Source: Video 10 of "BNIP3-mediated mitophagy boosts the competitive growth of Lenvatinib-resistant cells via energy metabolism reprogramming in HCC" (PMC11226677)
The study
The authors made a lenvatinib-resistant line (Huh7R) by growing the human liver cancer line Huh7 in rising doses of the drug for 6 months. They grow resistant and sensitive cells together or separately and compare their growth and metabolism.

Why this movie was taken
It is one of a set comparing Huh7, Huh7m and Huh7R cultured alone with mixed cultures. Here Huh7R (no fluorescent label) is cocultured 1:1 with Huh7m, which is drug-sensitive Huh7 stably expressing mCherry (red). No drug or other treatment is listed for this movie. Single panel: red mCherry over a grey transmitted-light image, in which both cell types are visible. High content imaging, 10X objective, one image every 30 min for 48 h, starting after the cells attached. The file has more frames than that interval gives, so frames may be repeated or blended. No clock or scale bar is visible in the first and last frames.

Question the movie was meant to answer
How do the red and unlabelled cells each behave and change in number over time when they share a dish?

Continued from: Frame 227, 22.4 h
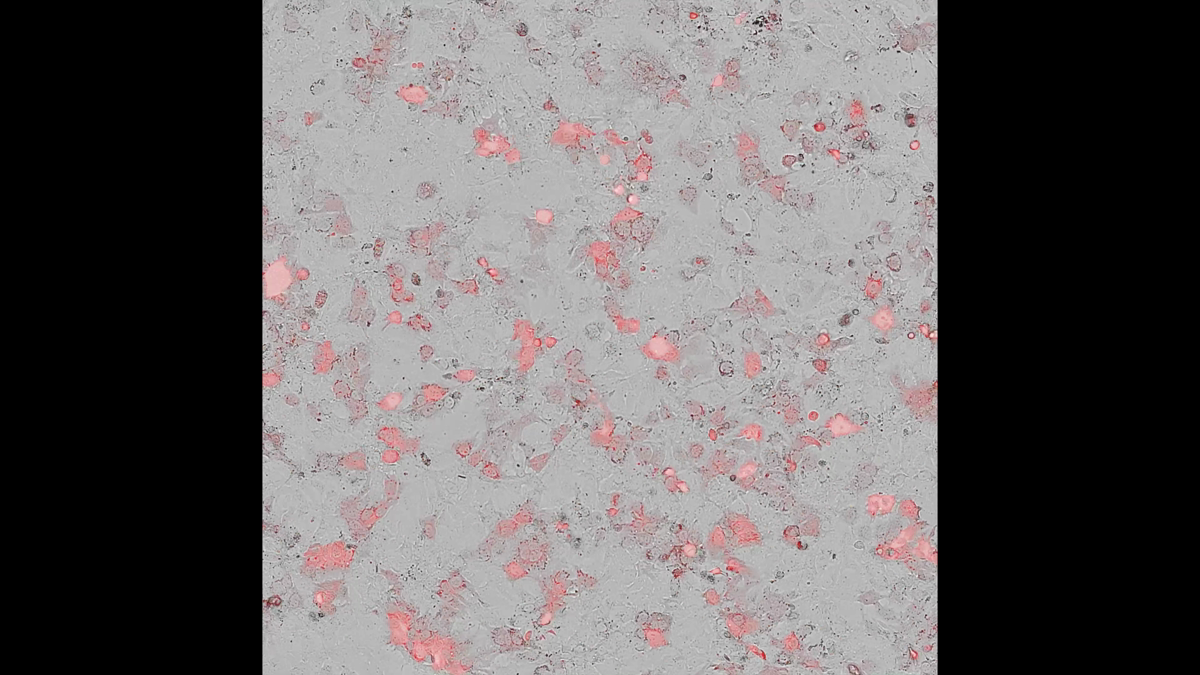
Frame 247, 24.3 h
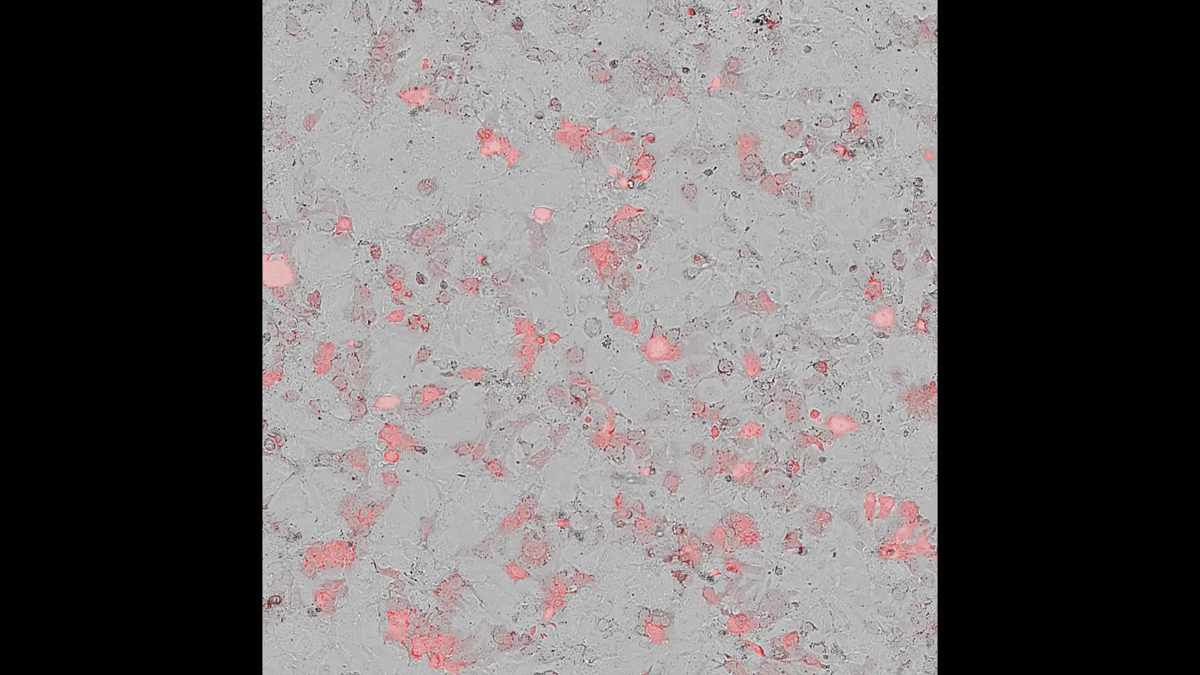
The near-confluent mixture now changes slowly, with Huh7m turning over cell by cell within a mostly stable Huh7R sheet. Most patches of both types keep their neighbours, as expected when contacts leave little free space to migrate into. A small, smooth-edged clearing in the upper-right Huh7R sheet disappears by about 23.4 h, probably the last of a gap being covered. This calm contrasts with the jump at 22.0 h and supports my view that recording time is missing there.

Huh7m still divides under these crowded conditions. At left, one cell is a bright ball by 23.1 h with a bar across its middle, as a metaphase plate would look, and by 24.0 h two dim, flat, adjoining bodies lie in its place, most likely daughters. Its mottled neighbour then rounds in turn by 24.3 h. Near the right edge another cell draws into a near-sphere by 24.3 h. At lower right, a mottled patch opens a cleft from about 22.6 h and is two separate bodies by 24.3 h; nothing rounds first, so two touching cells pulling apart fits better than division. In the upper-right cluster, several rounded Huh7m bodies give way to fragments and debris, suggesting death or detachment. Huh7m thus persists without wholesale loss, and no net decline is clear over these two hours.

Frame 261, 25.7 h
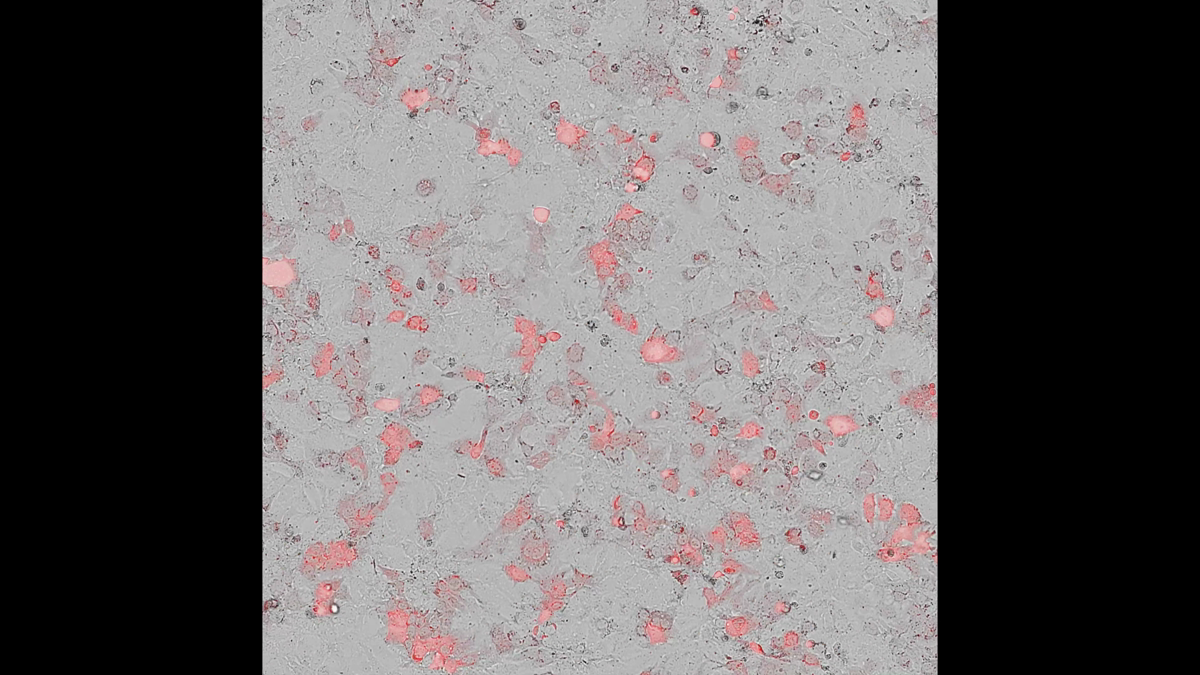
Huh7m turnover continues inside a largely stable Huh7R sheet. At left, the mottled cell that rounded at about 24.3 h, next to the pair formed by 24.0 h, is replaced by two small mCherry-positive bodies at 25.5 h, most likely daughters. Rounding and cleavage take about an hour, an ordinary mitotic pace, so crowding has not stopped these Huh7m cells from cycling. The near-sphere close to the right edge has not cleaved over more than an hour, so delayed mitosis, arrest or loose attachment all remain possible. The two bodies at lower right stay side by side with the cleft between them, which does not by itself show a division.

Other Huh7m cells contract or are lost. In the left-central field, a spread cell becomes a narrow, bright body with a long process by 25.5 h, probably as adhesions release, while a small compact cell beside the right-hand sphere disappears. In the upper centre, an mCherry-bright sphere and several dark round bodies appear abruptly without visible precursors. They are probably detached cells that drifted in, so the sphere should not be counted as a new cell. Losses and division coexist, and neither population clearly gains.

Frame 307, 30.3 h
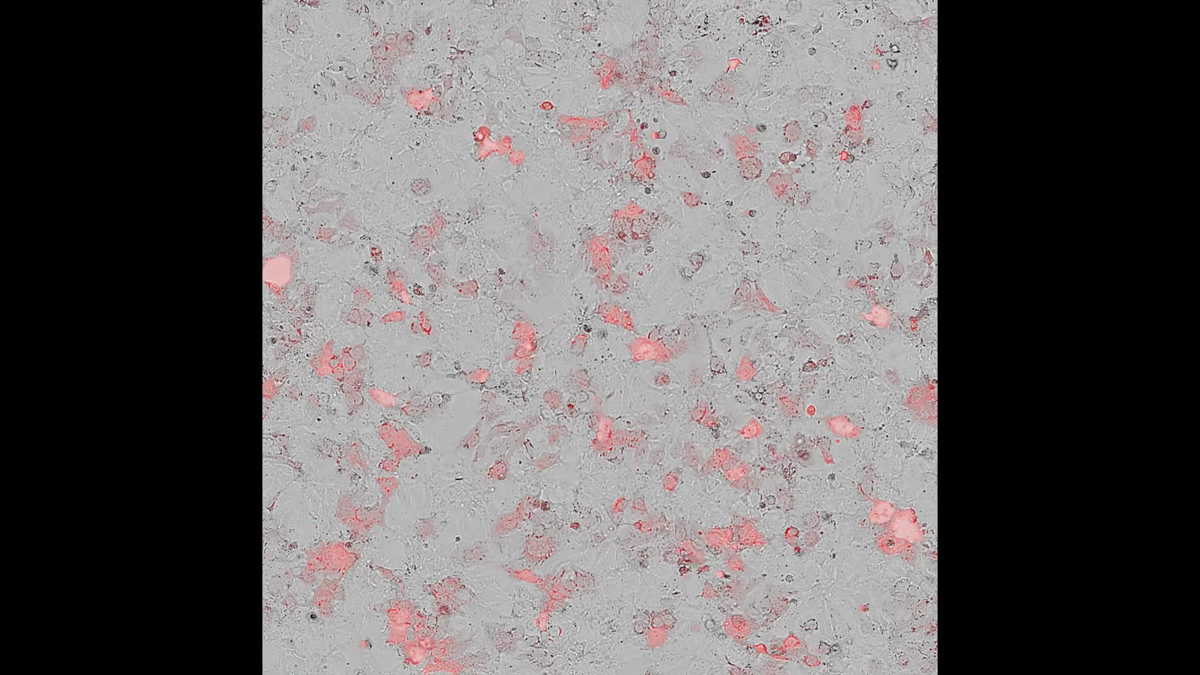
Huh7m cells mostly re-adhere or are lost over these hours, with no clear new division, while the Huh7R sheet stays largely unchanged. At lower right, the two bodies close the cleft between them by about 27 h, and the neighbouring fingered cells draw together into a compact, brighter mass, as attached cells pulled back into tight contact would do. Contraction and greater cell thickness probably account for the rise in mCherry brightness. In the left-central field, the retracted cell is a bright body at 26.0 h and two flatter bodies by 26.5 h; division, or separation from a neighbour it touched, would both fit.

One Huh7m cell beside the right edge probably dies by apoptosis: spiky and attached until 28.5 h, it draws into a bright ball at 29.0 h and is scattered fragments by 29.5 h. The near-sphere below it becomes irregular and partly re-spreads by 30.3 h without visible cleavage, so reversible rounding or failed mitosis now seems likelier than normal division. Small Huh7m spheres in the upper-left centre and beside the left-central cluster disappear, probably by detaching. Other spheres appear only briefly, including the upper-centre one I judged to be floating. Losses fall mainly on rounded cells, attached Huh7m patches persist, and mCherry-covered area does not change.

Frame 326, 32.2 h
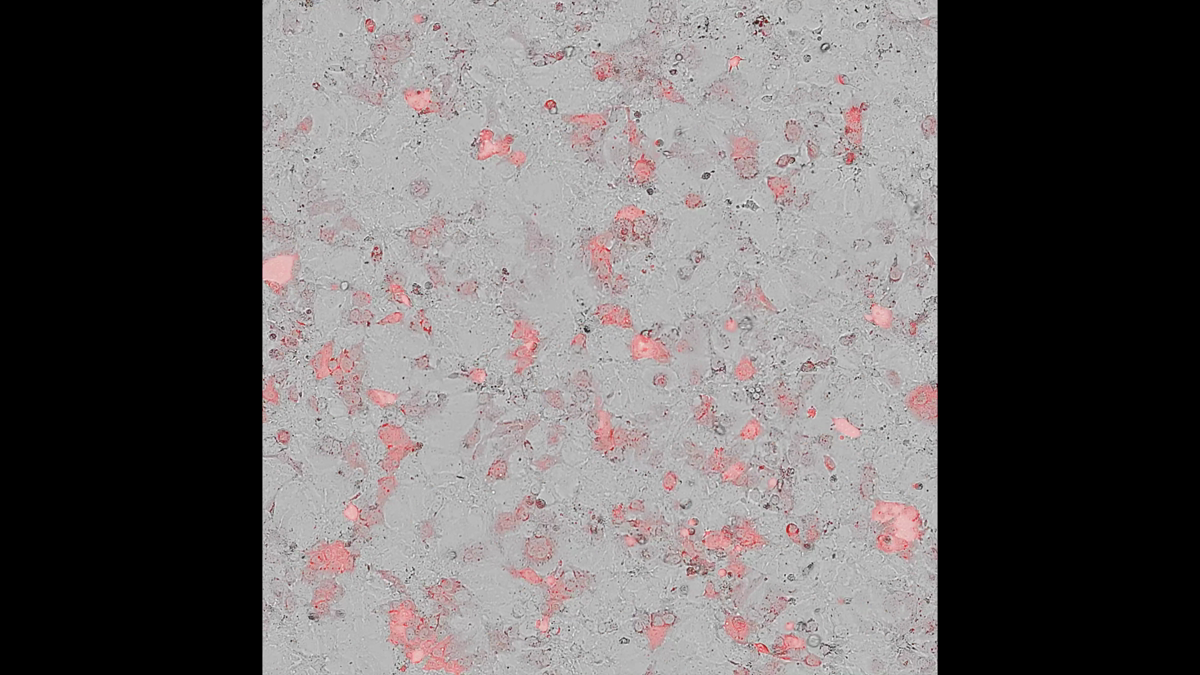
Huh7m cells keep rounding, contracting and being shed within a Huh7R sheet that changes little, and no clear Huh7m division is visible. A small sphere on the right shrinks by 31.3 h into a ragged, bright remnant, which fits apoptosis. Below it, a polygonal cell narrows into a compact, bright body, either by pulling in its adhesions or because it is entering mitosis. Around the lower-right-central cluster, small mCherry-positive spheres appear by 31.9 h, and small dark, partly mCherry-positive bodies gather near the left edge. These suggest shedding or fragmentation, though drifting debris could add to them.

A bright sphere over an attached Huh7m patch near the bottom is present only at about 31.5 h and is a blurred disc by 31.9 h, while the patch beneath keeps its spiky outline. It is therefore probably a loose cell touching down and drifting off, not an attached cell that rounded. The paired bodies and their neighbours at far lower right now form one rounded mass with indistinct borders; tight packing and cell fusion look alike here.

Losses seem modest, and most attached Huh7m patches persist. Hidden borders leave Huh7R growth unmeasured.

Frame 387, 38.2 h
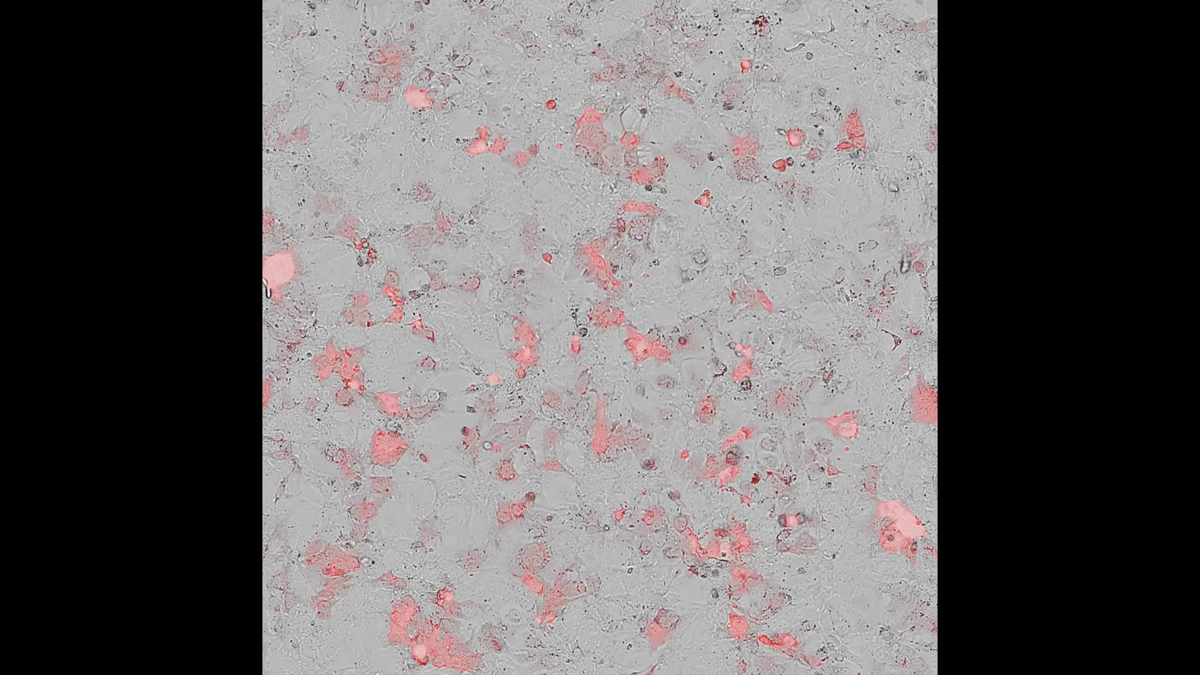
Huh7m cells still divide in the crowded Huh7R sheet, but others are lost, so their turnover remains close to balanced and mCherry-covered area stays flat. At right, the compact, bright body becomes two adjoining lobes by 33.2 h, which flatten into one broad patch by 35.2 h, so its narrowing was probably mitotic. The two daughters may be tightly joined, or the furrow may have regressed to leave a binucleate cell. In the upper centre, a large mottled Huh7m cell draws into a smooth, bright ball by about 36 h, is cleaved into two adjoining balls by 37.7 h and is re-spreading as two mottled bodies at 38.2 h, the clearest division since the jump. At left, an oblong bright cell gives way to two flatter bodies by about 33.5 h and probably divided too.

Losses come by several routes. The ragged remnant above the right-hand pair is gone by 34.1 h, supporting apoptosis. Near the right edge, a compact cell shrinks by 37.2 h and then vanishes, and in the upper right another rounds at 35.2 h and disappears within an hour; death or detachment fits both. A nearby cell turns spiky, then collapses into small rounded bodies, probably dying.

The far lower-right mass re-spreads into a bright part and a mottled part, favouring tight packing over complete fusion. Huh7R cover looks stable, though its cell number remains unreadable.

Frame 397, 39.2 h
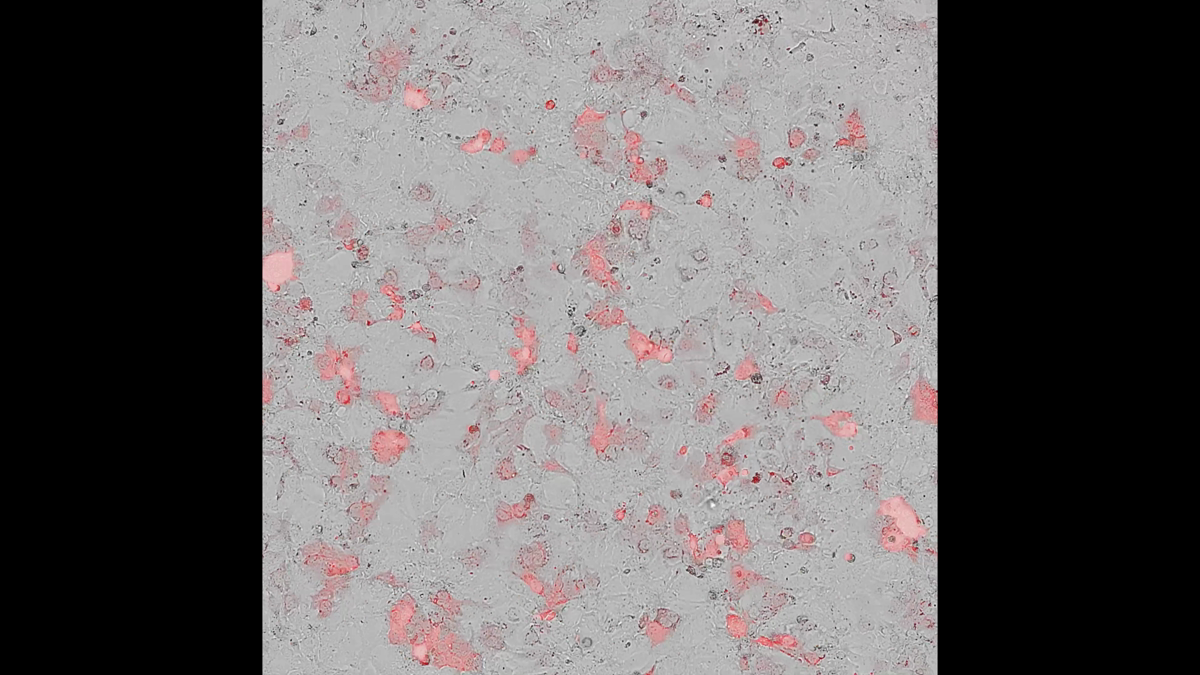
Huh7m cells keep changing shape and shedding rounded cells inside a stable Huh7R sheet, with no new cleavage in this hour. Attached cells remodel in both directions. In the left-central field, an angular cell has drawn into a rounder, scalloped body by 38.7 h, and a round cell at lower left loses its bright, compact form and blends into its flatter patch. In the upper right, a bright sphere becomes dimmer and less regular, so it may be flattening or leaking mCherry as its membrane fails.

Small bright Huh7m bodies disappear near the top and left of centre, and the upper lobe of a right-central pair vanishes by 38.7 h, probably through detachment or death. At lower right, a bright body flanked by dark spheres shifts between time points and is gone by 39.2 h, so it was probably a floating cluster. A dim, flat Huh7m cell next to where it lay has by then become round and brighter, as expected when a spread cell thickens on entering mitosis, though loss of adhesion would look the same. Most large Huh7m patches persist, so losses remain modest.

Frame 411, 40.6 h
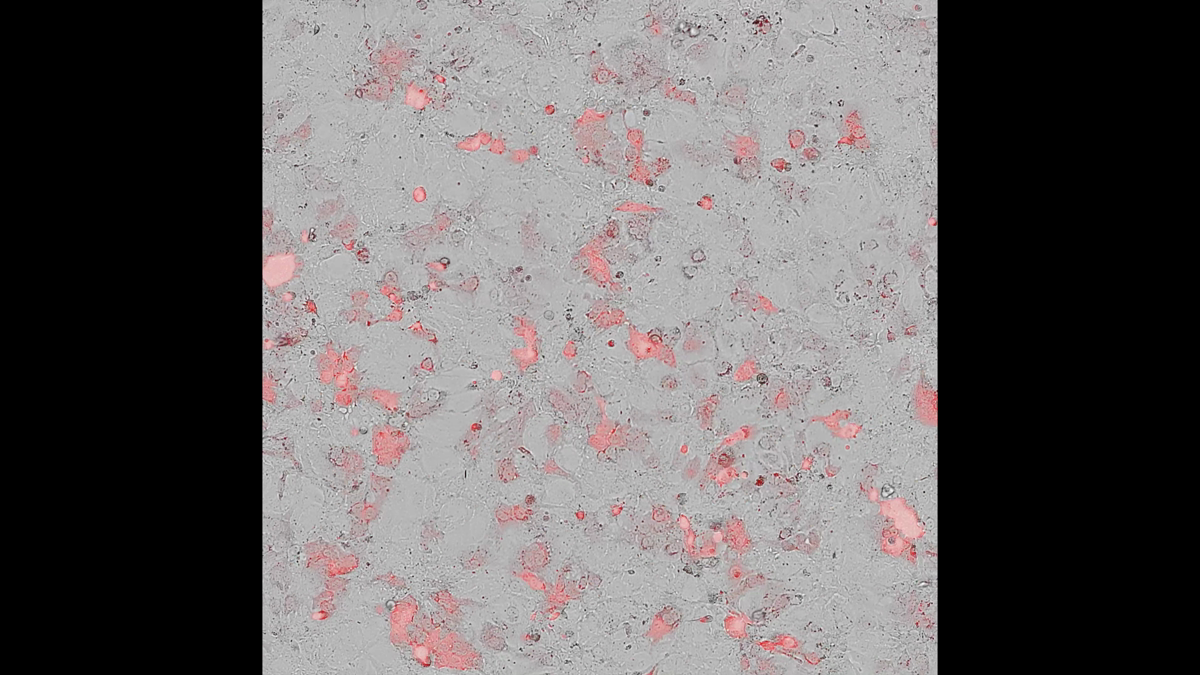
At least one Huh7m cell probably completes division. In the lower right, the newly rounded cell lengthens by 39.7 h, with a small bright sphere resting on one end that is probably a floating cell. By 40.4 h the rounded cell is replaced by two pale, flat bodies with a bright cleft between them. The fall in mCherry brightness does not mean leakage: summed over that spot, the signal returns to within a few percent of what it was while the cell lay flat before rounding. The cell therefore looked bright because it was thick, and its presumed daughters look dim because they have spread.

Other attached Huh7m cells remodel. In the left-central upper field, a dim, granular cell compacts by 39.7 h and is a bright sphere by 40.4 h; mitotic entry or loosening would both fit. In the centre, a bright rounded lobe disappears from a patch that is then broader and angular, by re-spreading or shedding.

Small mCherry-positive bodies and refractile clusters appear without precursors, probably drifting in. The Huh7R sheet stays intact, and most large Huh7m patches persist.

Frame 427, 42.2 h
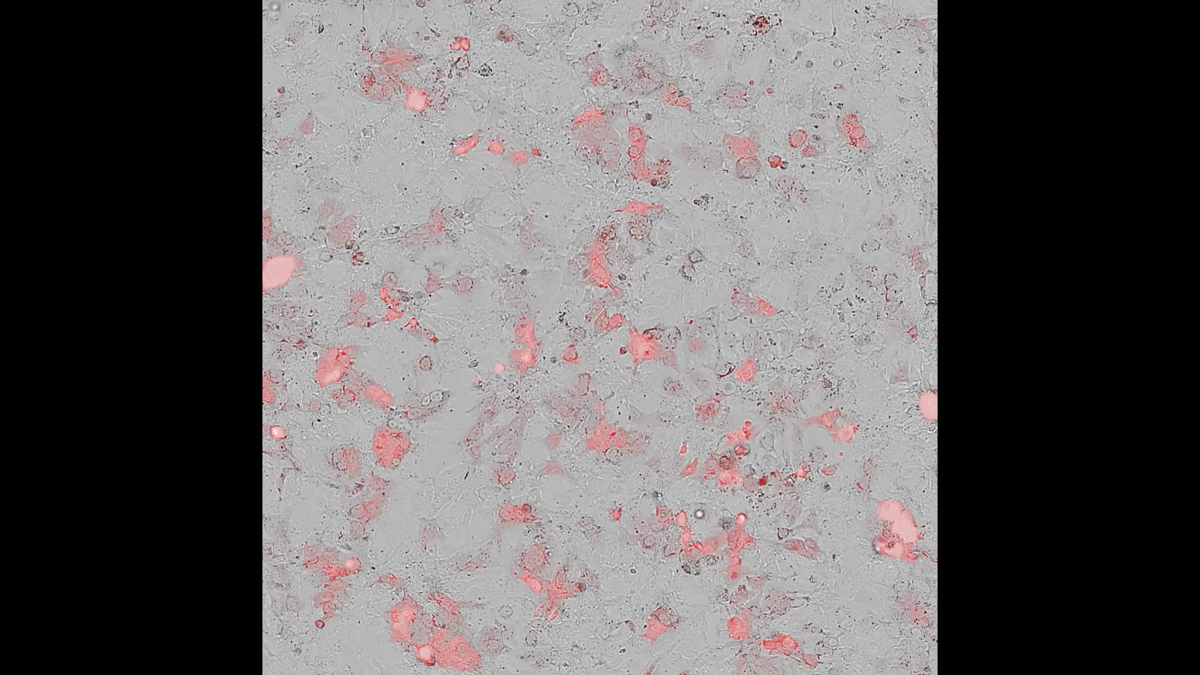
Attached Huh7m cells mostly contract and round within the crowded sheet, and other rounded ones are lost, with no convincing division. At the right edge, a broad, mottled cell becomes a smooth, bright, compact body between 41.4 and 41.7 h and stays that way. Mitotic entry or abrupt loss of adhesion would both fit. At left, a lobed cluster draws into a compact oval by 42.2 h, and in the lower-right centre a spread cell narrows into a strand with a bright rounded end, both probably through actomyosin contraction.

The bright sphere in the left-central upper field disappears by 41.4 h without visible daughters, so detachment now fits better than the mitotic entry I considered. A small upper-central Huh7m cell also vanishes then, leaving dark debris that suggests death. A two-lobed bright body near the top left appears abruptly by 40.9 h and persists, more likely a lodged floating cell or pair than a new division. The Huh7R sheet remains intact, most large Huh7m patches persist and mCherry-covered area is unchanged, so these losses do not yet show as a net decline.

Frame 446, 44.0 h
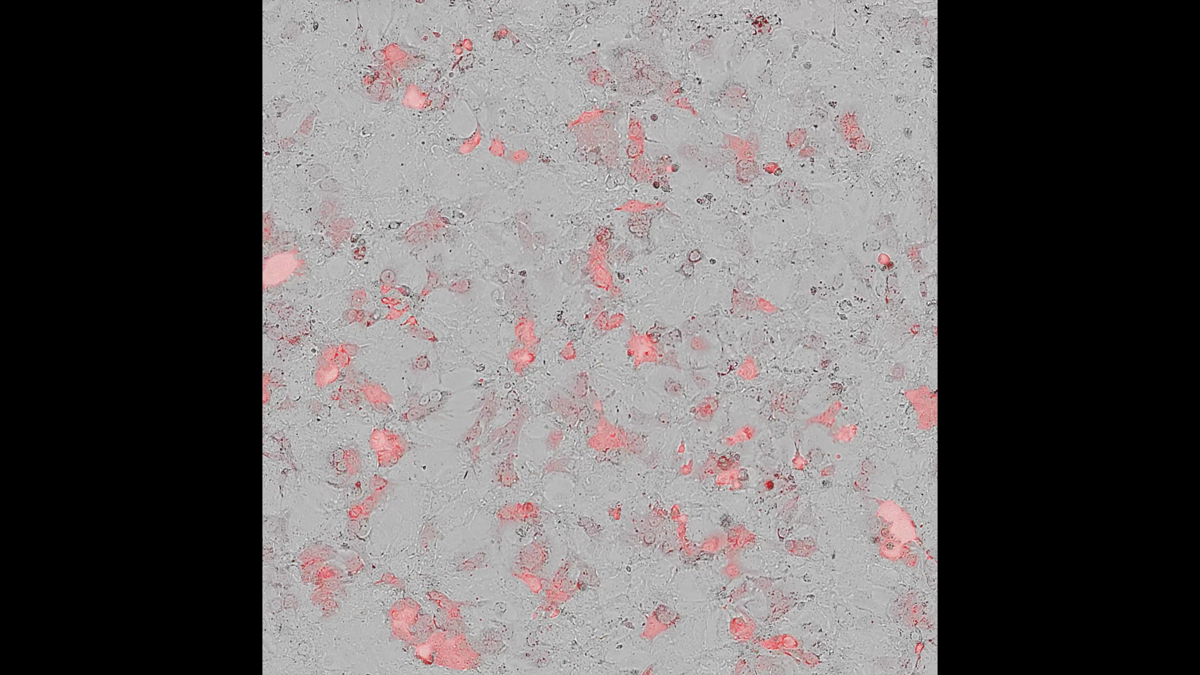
Attached Huh7m cells keep changing tension and adhesion while loose ones are cleared, and one has probably divided. The right-edge cell, compact since about 41.7 h, re-spreads by 43.2 h as an upper and a lower lobe, and a pale boundary still separates the two at 44.0 h. About an hour and a half of rounding followed by two spread parts fits mitosis with cleavage; part of the cell lies outside the field, so a regressed furrow is not excluded. At left, a mottled, scalloped cell becomes smoother and brighter from 43.2 h, probably as it contracts and thickens.

Small bright spheres at the left edge, left of centre and on the lower-left patch are gone by 43.2 h. Another sits over the lower-left Huh7R sheet only at 43.2–43.4 h, so it is probably a floating cell, not a local loss. Round caps on the lower-right-central cluster also disappear, leaving its attached patches behind. Most large Huh7m patches persist; Huh7R cover remains broad, but growth stays unmeasured.

